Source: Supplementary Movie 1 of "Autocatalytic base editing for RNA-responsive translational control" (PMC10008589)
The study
The authors build RNA sensors in which ADAR enzymes edit a stop codon when the sensor pairs with a chosen target RNA, so that a downstream protein can be made. One test bed is C2C12, a mouse myoblast line that can be steered towards a muscle or a bone-forming lineage, with sensors aimed at marker RNAs of each.

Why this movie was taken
It is a check on the muscle-lineage cultures, not on the sensors. C2C12 cells were grown to confluence and kept in serum-restricted medium for 7 days; the Methods give this muscle medium as DMEM with 2% horse serum and insulin-transferrin-selenium, replaced every 48 h. Single greyscale view, apparently unstained transmitted light, with black bars at either side; no fluorescent marker or colour code is described. The text does not say whether these cells carry a sensor plasmid. No clock or scale bar is visible in the supplied frames, and the microscope, frame interval and scale are not stated.

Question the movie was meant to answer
After this culture treatment, what do the cells look like and what, if anything, do they do during the recording?

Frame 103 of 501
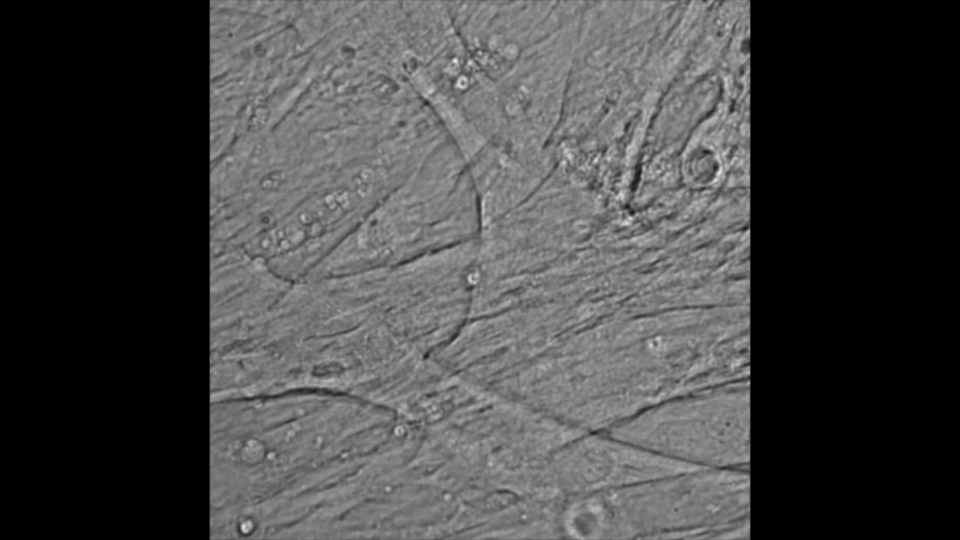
These are C2C12 myoblasts after a week of serum restriction, a treatment that pushes a confluent culture out of the cell cycle and into muscle differentiation. In other C2C12 work, losing serum mitogens lets MyoD and myogenin switch on muscle genes; the myoblasts then align and fuse into multinucleated myotubes, which build sarcomeres. Mature myotubes can twitch spontaneously when membrane depolarisation releases calcium from the sarcoplasmic reticulum and myosin pulls on actin. Movement is therefore the functional test here: the movie asks whether these cells have made working contractile machinery, independently of any RNA sensor.

The cells now form a crowded, overlapping sheet with long, tapering borders. Fine lines run roughly parallel through much of it, probably actin bundles or aligned cell edges, though unstained light cannot tell these apart. A thicker, elongated structure ends in a granular mass in the close-up, and it may be a myotube tip anchored among flatter cells. Vesicle clusters and rounded bodies suggest vacuolated or dying cells, common in serum-starved cultures. I cannot confirm fusion, because rows of nuclei within one cell are not clear, nor sarcomeres, because no cross-striations are resolved. A single frame cannot show contraction, so this is the resting reference for later shape changes.

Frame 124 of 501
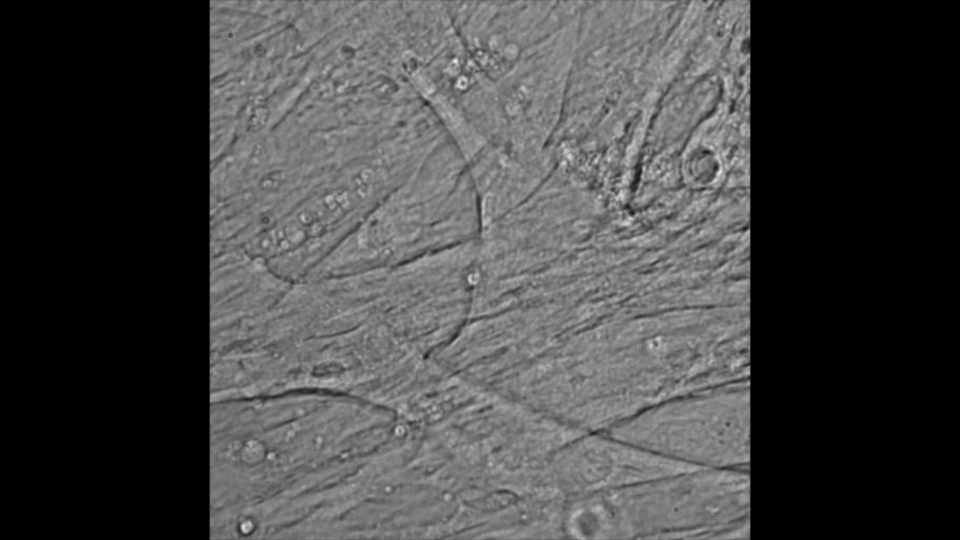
The culture stays mechanically quiet over this interval, with no twitch or shortening that I can distinguish from frame-to-frame flicker. The long cell borders keep their curves and meeting points, and the thick, possibly myotube-like structure stays anchored at its granular end. The vesicle cluster beside the tapered cell tip shows at most slight changes in texture, with no directed shift and no pull on the neighbouring borders, as a contracting cell should produce.

This stillness does not show that contractile machinery is missing. In other C2C12 work, spontaneous twitching is intermittent, and many myotubes stay still without electrical stimulation. These cells could be resting between calcium releases, have immature sarcomeres or excitation–contraction coupling, or simply be unfused. Because the frame interval is unknown, a brief twitch could also fall between the frames seen here. The resting reference therefore still holds.

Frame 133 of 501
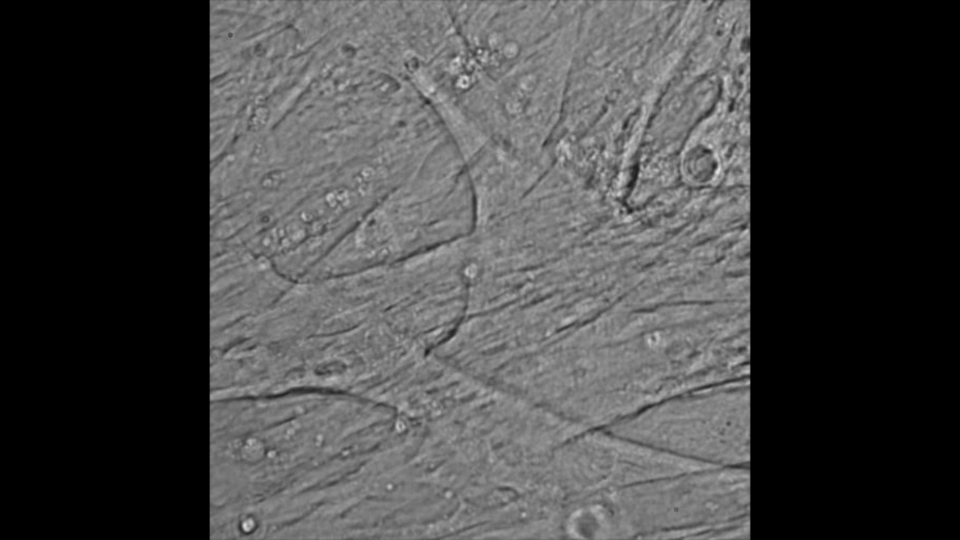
The culture now twitches: muscle tissue shortens abruptly, then relaxes. The granular mass, the thick structure's tip and the aligned central sheet move together, roughly toward the upper end of that structure. The pull starts at frame 125, peaks by about 128, holds briefly, then eases, leaving the cell borders near but not fully back at their starting positions. If the title card's 300 µm is the width of the field, the sheet beside the mass moves about 15 µm, the large round inclusion 9 µm and the cell with the row of vesicles 4–5 µm. The tissue beyond that row, farthest from the mass, shifts 1 µm or less, so this is not a stage shift.

The upper ends of the cells above the mass also stay nearly in place, so the shortening zone probably lies between them and the mass. Fast onset with slower recovery fits muscle contraction, probably calcium release driving myosin, followed by calcium re-uptake and elastic recoil. Non-muscle actomyosin contraction is usually slower, though the frame interval is unknown. The twitch favours the earlier "resting between calcium releases" reading and implies working contractile machinery, although sarcomeres and fusion remain unresolved.

The thick structure's tip bends during the pull and straightens afterward, so it may be passively compressed. I earlier called this end anchored; it is in fact movable.

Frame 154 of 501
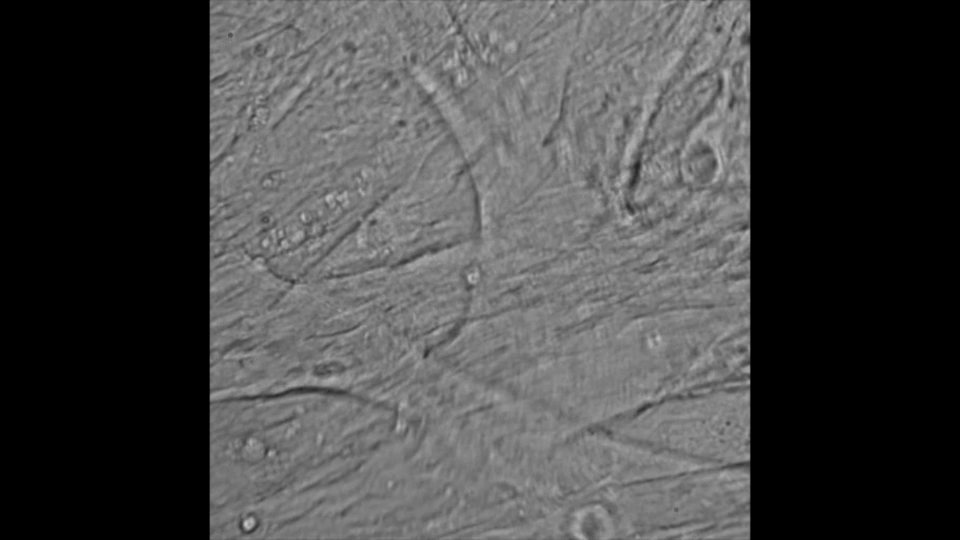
The culture finishes relaxing, rests, then apparently begins a second twitch. By frame 137 the granular mass, thick structure's tip and central sheet have eased a little further from the first pull, so the incomplete return noted earlier was partly relaxation still in progress. The cells then hold still through frame 151, probably with calcium pumped back into the sarcoplasmic reticulum and myosin largely disengaged.

At frame 154 the granular mass, upper vesicle cluster and lower cell junctions smear into streaks roughly along the direction of the earlier pull, while the cell with the row of vesicles stays sharp. This selective smearing suggests fast tissue movement rather than whole-field defocus, although video compression may exaggerate the lost texture. Most borders remain near their resting positions, consistent with contraction onset.

A repeated twitch after rest favours spontaneous excitation of muscle-like cells over a one-off retraction. The widespread motion could reflect one contractile myotube tugging attached neighbours, or several firing together; this frame cannot separate them.

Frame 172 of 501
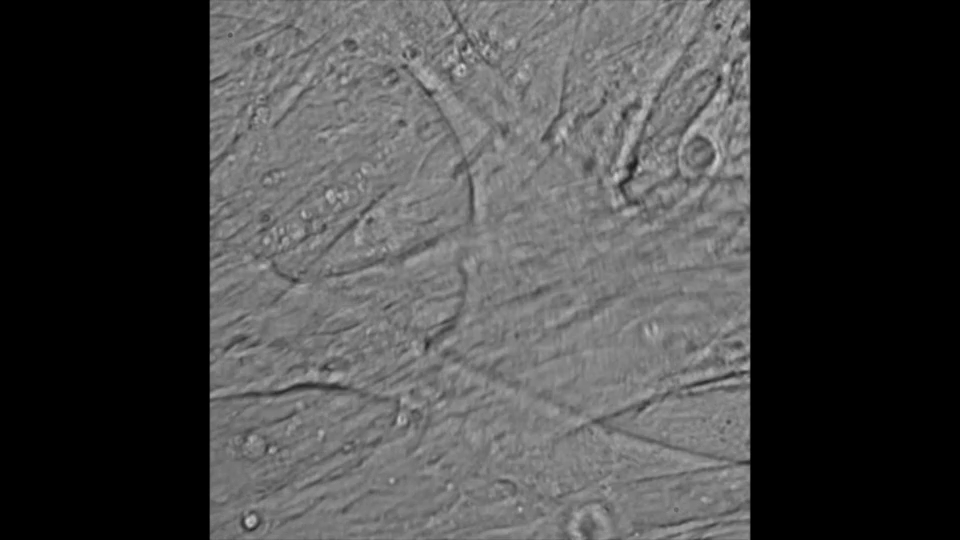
The muscle-like cells complete the second twitch and fire a third, so contraction is now repetitive. By frame 157 the granular mass and thick structure's tip have been pulled toward that structure's upper end, confirming that the smear at 154 was contraction onset. The pull is easing by 160 and the cells are back near rest by 163, where they stay until 170. At 171 the lower sheet smears and begins to move, and at 172 the same pull has returned, 17 frames after the previous onset.

Each twitch kinks the tip and then lets it straighten, which supports passive buckling by a force from elsewhere. The repeated direction and shape suggest the same contractile cell or group acts through the same attachments. The curved central border and lower junctions also shift, so neighbours are probably towed along, although simultaneous firing remains possible.

Near-complete recovery argues against retraction or migration and fits calcium release followed by re-uptake, with the sheet recoiling elastically. The quiet intervals probably reflect the time to the next spontaneous depolarisation; calcium and voltage are not measured here.

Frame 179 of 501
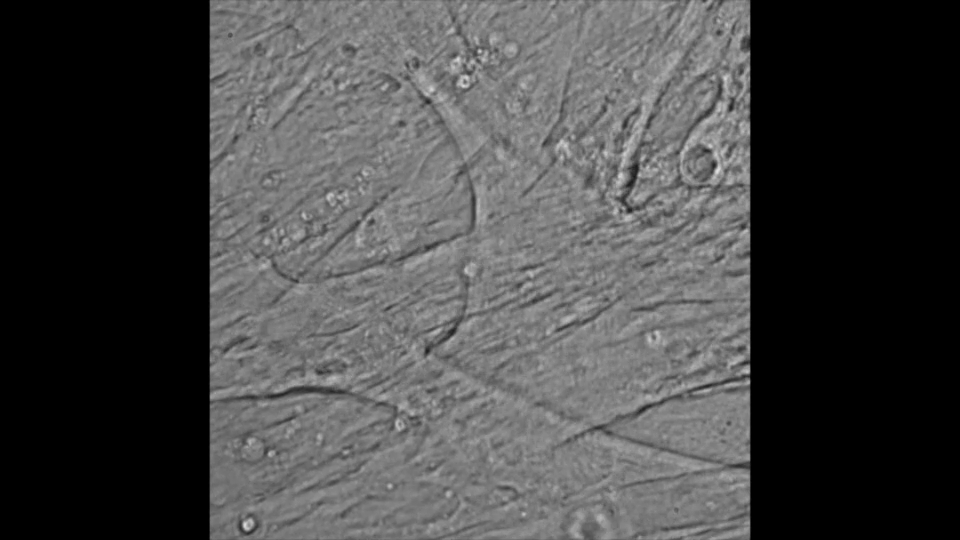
The third twitch runs from hold into relaxation, following the same sequence as the earlier two. The muscle-like cells keep tension through about frame 175, with the thick structure's tip sharply kinked. The pull eases by 177 and then falls away quickly through 178 and 179. By 179 the tip is nearly straight, with only a small bend left at its end, so relaxation is almost but not clearly complete. This fits calcium being pumped back into the sarcoplasmic reticulum while myosin lets go and the stretched sheet recoils.

The tapered cell with the large round inclusion returns alongside the granular mass, and the inclusion keeps its shape, so it is probably carried rather than contracting. The sheet by the mass and the curved central border slide back farthest, about 15 and 12 µm, the upper vesicle cluster and lower junctions about 8, and the row of vesicles 4–5 µm with its spacing unchanged. This graded movement favours force spreading through cell attachments over every cell firing together. The vesicle-row cell's lower corner also moves back outward from the border, so that cell had been narrowed during the pull. Which cell actively shortens is still not identified.

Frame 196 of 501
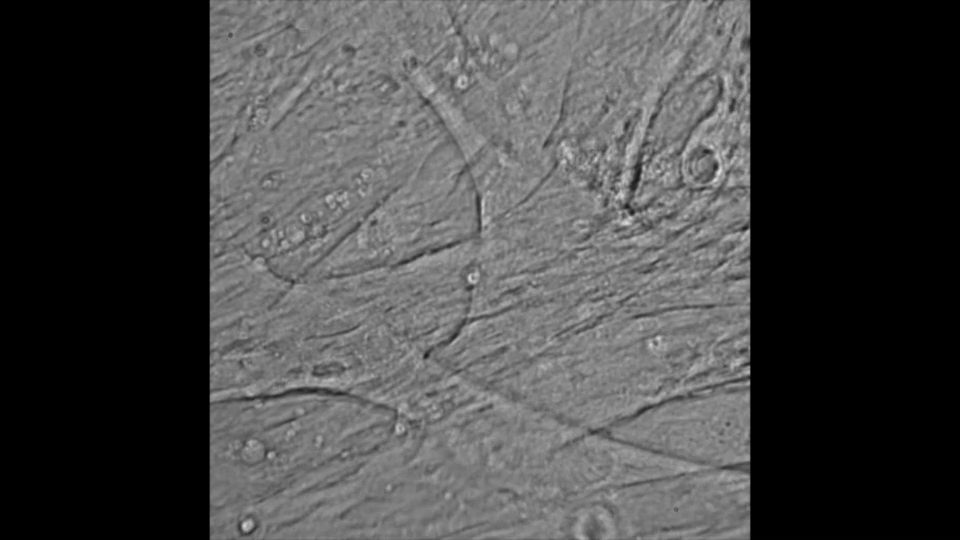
The muscle-like cells finish recoiling from the third twitch, rest, and then begin a fourth. By frame 182 the curved central border and the small round vesicle below it have slid a little further back, away from the pull, confirming that relaxation was incomplete at 179. The granular mass, the thick structure's tip and these borders then hold still through 193. Resting calcium has probably been restored and most myosin has let go, leaving the sheet at its elastic equilibrium.

This pause is longer than the one between the second and third twitches: 25 frames separate the third onset from the new one, against 17 before. Such uneven timing fits spontaneous, irregular depolarisation better than a strictly regular drive, though voltage is not measured.

At 196 the upper vesicle cluster and parts of the lower sheet soften, much as they did when the second twitch began. A bright round body on the lower sheet has already shifted by about 0.7 µm in the pull direction, so the softening marks early contraction rather than compression alone. The granular mass and central border have not yet followed.

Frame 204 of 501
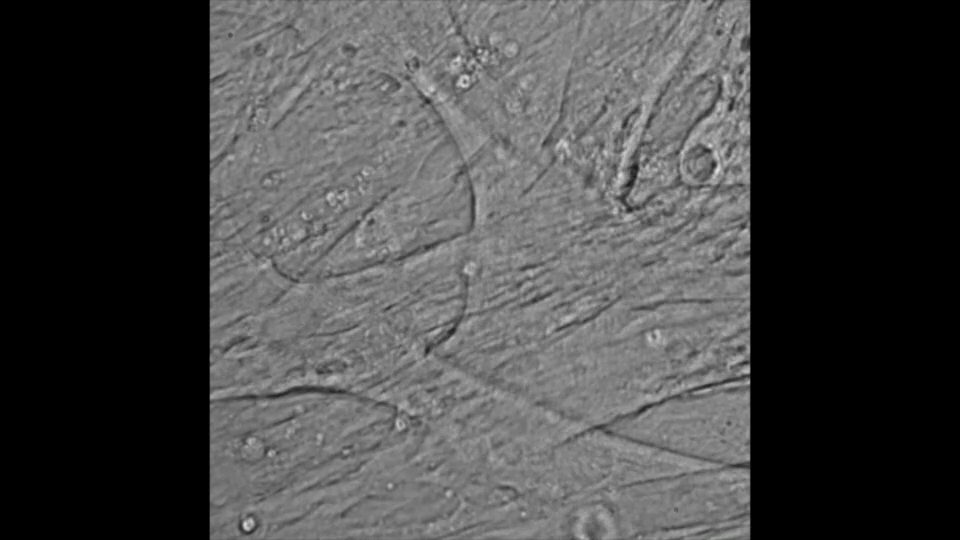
The muscle-like cells carry the fourth twitch through its peak and well into relaxation. By frame 197, one frame after onset, the pull is established and the thick structure's tip is already kinked. Tension holds through 201, eases by 203 and is mostly released at 204, with the tip still bent and the curved central border and its small vesicle short of rest. Rapid pull, brief plateau and slower release again fit a calcium pulse loading myosin, then re-uptake and elastic recoil.

This onset came 25 frames after the third, against 17 between the second and third, which supports irregular spontaneous excitation. The pull's direction, kinking and reach barely differ from before, so the same contractile source probably acts through lasting attachments, without weakening. The row of vesicles shifts 4–5 µm in the pull direction while that cell's lower corner slides inward by about 6 µm. The cell is therefore displaced and narrowed, though less than the tissue by the granular mass, as expected where transmitted force fades.

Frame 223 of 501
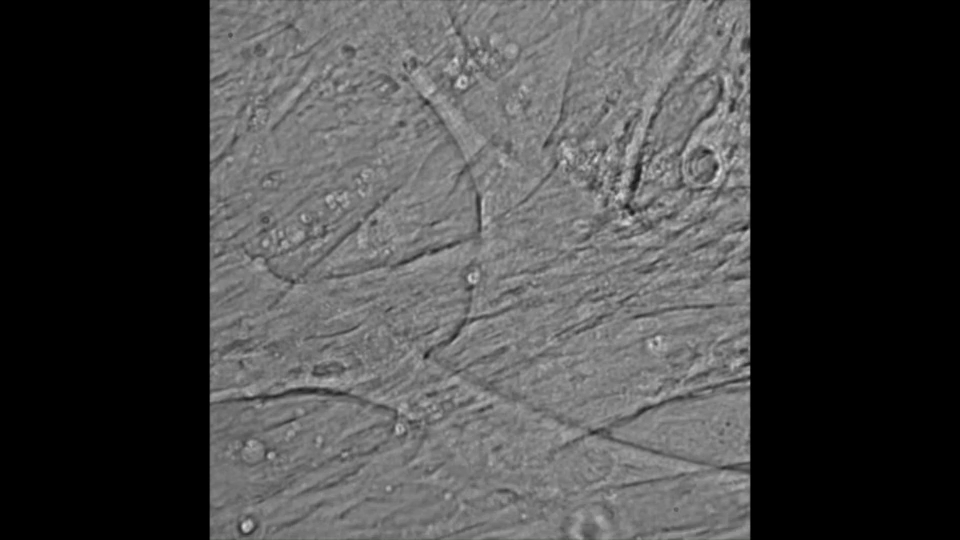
The muscle-like cells finish relaxing from the fourth twitch, rest, and are just starting another at the current frame. Most of the recoil is over by frame 207: the thick structure's tip has straightened, and the curved central border and the small vesicle below it have slid away from the pull. A slight further creep ends by about 213. This fast release followed by a small slow tail probably reflects myosin detaching as calcium is pumped back, then viscous settling of the stretched sheet and its attachments.

From 213 to 222 the borders, vesicle and granular mass hold their positions, so the cells keep no visible residual shortening.

At 223 the upper vesicle cluster softens, as it did at 196, and the bright round body on the lower sheet shifts by about 0.3–0.4 µm in the usual pull direction. The shift is small but stands clear of the resting jitter, so this is probably the first moment of a fifth contraction. That puts it 27 frames after the fourth, close to the previous gap of 25, so so few intervals do not show excitation slowing.

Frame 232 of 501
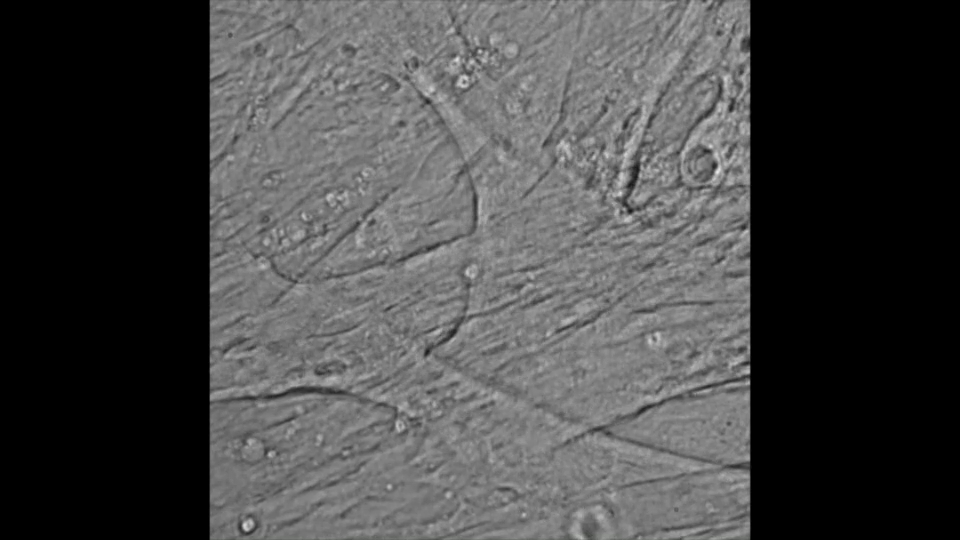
The muscle-like cells run through the fifth twitch and are nearly relaxed again by the current frame. By 225 the thick structure's tip is sharply kinked and the granular mass, round inclusion and curved central border have been pulled in the usual direction. Tension holds through 227, begins easing by about 229, and by 231–232 the tip is almost straight, though the border and the small vesicle below it still sit short of rest. This again fits a calcium pulse followed by re-uptake and recoil, and confirms that the softening and slight shift at 223 were contraction onset.

The gap since the fourth onset is 27 frames, after gaps of 29, 17 and 25, so the rhythm looks irregular rather than steadily slowing.

The small vesicle loses its crisp outline during the pull and regains it afterward, so contraction probably also tilts or lifts the sheet slightly. The row of vesicles is carried 4–5 µm, about a third as far as the small vesicle, and returns with it.

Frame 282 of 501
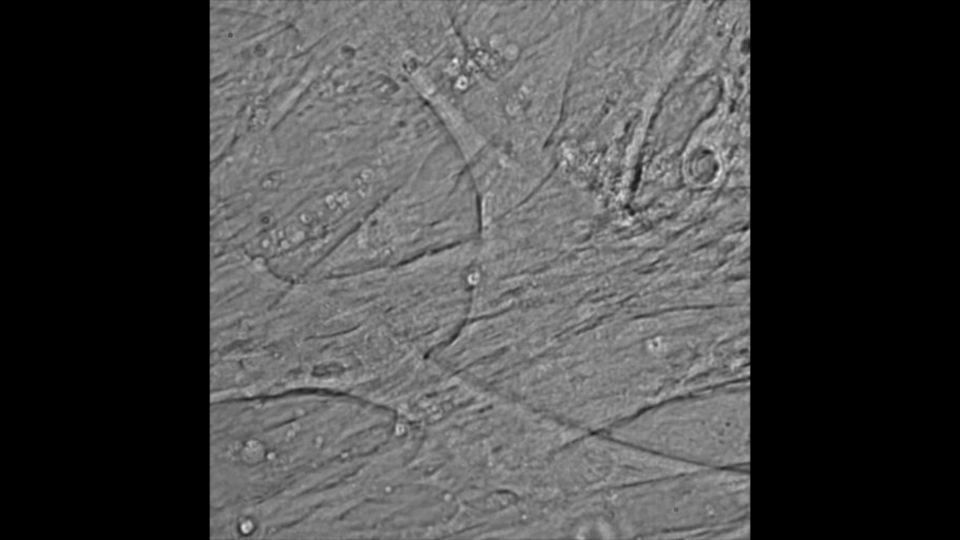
The muscle-like cells finish relaxing from the fifth twitch, then enter the longest rest so far. By frame 240 the curved central border and the small vesicle below it have recoiled most of the remaining way, and only a trace of settling is left by 249. The fine cell edge running from the granular mass to that border becomes continuous again, which supports the idea that the pull briefly tilts or lifts the sheet.

From 249 to 282 these structures and the straightened tip hold still, and no weak twitch interrupts the rest.

About 59 frames have passed since the fifth onset, twice the longest earlier gap. The cells may fire in bursts separated by pauses, or excitability may be falling; slow depolarisation or calcium-store refilling could underlie either. I earlier favoured irregular timing over slowing, but this pause makes slowing harder to dismiss. The stable resting shape argues against sustained contracture or detachment.

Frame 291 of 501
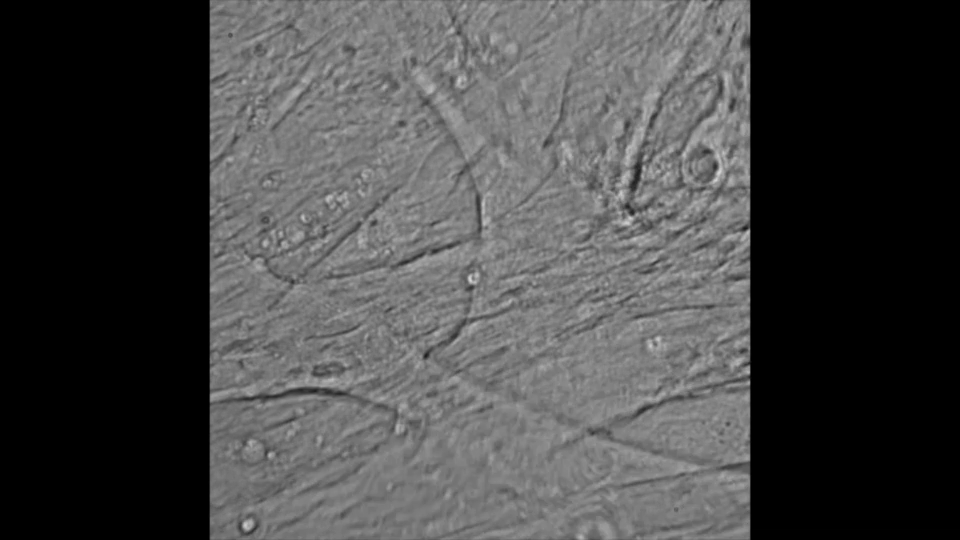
The muscle-like cells stay at rest through frame 290 and begin a sixth twitch at 291. Until then, the straight tip, round inclusion and curved central border hold still, so resting tension is steady and calcium is probably low. At 291 the granular mass, upper vesicle cluster and lower sheet smear, while the cell with the row of vesicles stays crisp, a pattern seen at 154 just before a confirmed pull. The bright round body on the lower sheet has already moved about 1.3 µm in the usual direction, so the lost texture comes from moving tissue and not from compression alone.

The tip has not kinked and the main borders have barely moved, so this is the very start of the pull. The rest since the fifth onset has been 68 frames, and the long pause was a delay before the next spontaneous depolarisation rather than lasting loss of excitability.

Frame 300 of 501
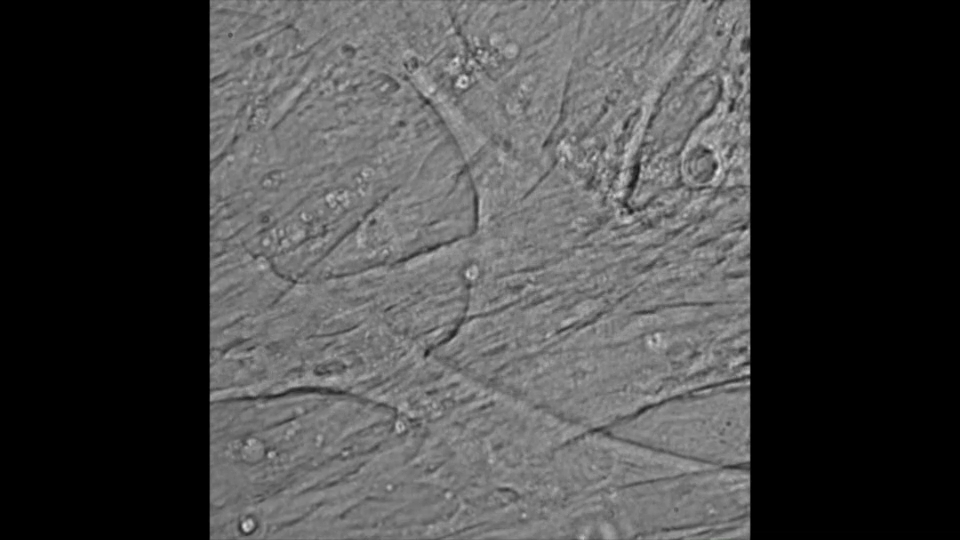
The muscle-like cells carry out the sixth twitch and are mostly relaxed again by frame 300. By 293 the thick structure's tip has folded into a sharp kink, and the granular mass, round inclusion and curved central border have moved in the usual direction. Tension holds through 295 and is easing by 297. By 299–300 the tip is nearly straight, but the border and the small vesicle below it still sit slightly short of rest, as expected while the sheet settles.

The rest since the fifth onset was 68 frames, yet this twitch matches the earlier ones in reach to within about 2%, with the same kink and duration. The long pause therefore delayed firing without weakening contraction, which argues against fatigue or lasting loss of excitability. A constant response after such different rests suggests a near all-or-none trigger, probably an action potential releasing stored calcium; rat myotubes cultured without neurons do fire spontaneous action potentials as they contract (PMC5095645). Bursts with pauses or irregular firing both remain possible.

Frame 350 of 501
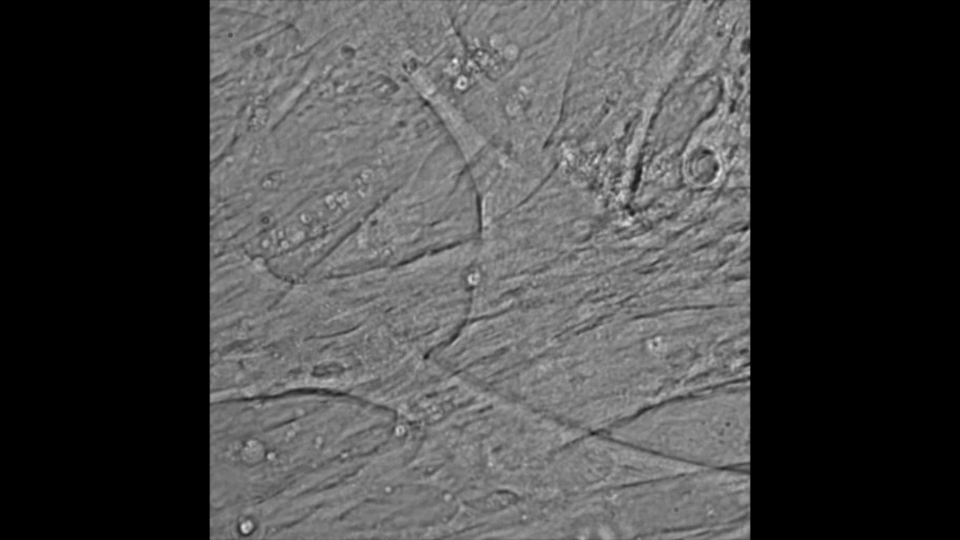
The muscle-like cells complete their recoil from the sixth twitch and then enter a second long rest. By frame 308 the curved central border and the small vesicle below it have slid back from the pull, and the fine cell edge running from the granular mass to that border is continuous again, so the sheet has probably flattened as before. Through 350 these structures and the straight tip hold still and no weak twitch appears, consistent with low resting calcium and little active myosin tension.

About 59 frames have passed since the sixth onset, approaching the previous 68-frame gap. The sixth twitch was therefore not followed by the closely spaced firing seen earlier, which weakens the burst-and-pause reading and favours a lower firing rate. Slower spontaneous depolarisation could explain this, but two long gaps cannot exclude chance. The preserved resting shape still argues against contracture or detachment.

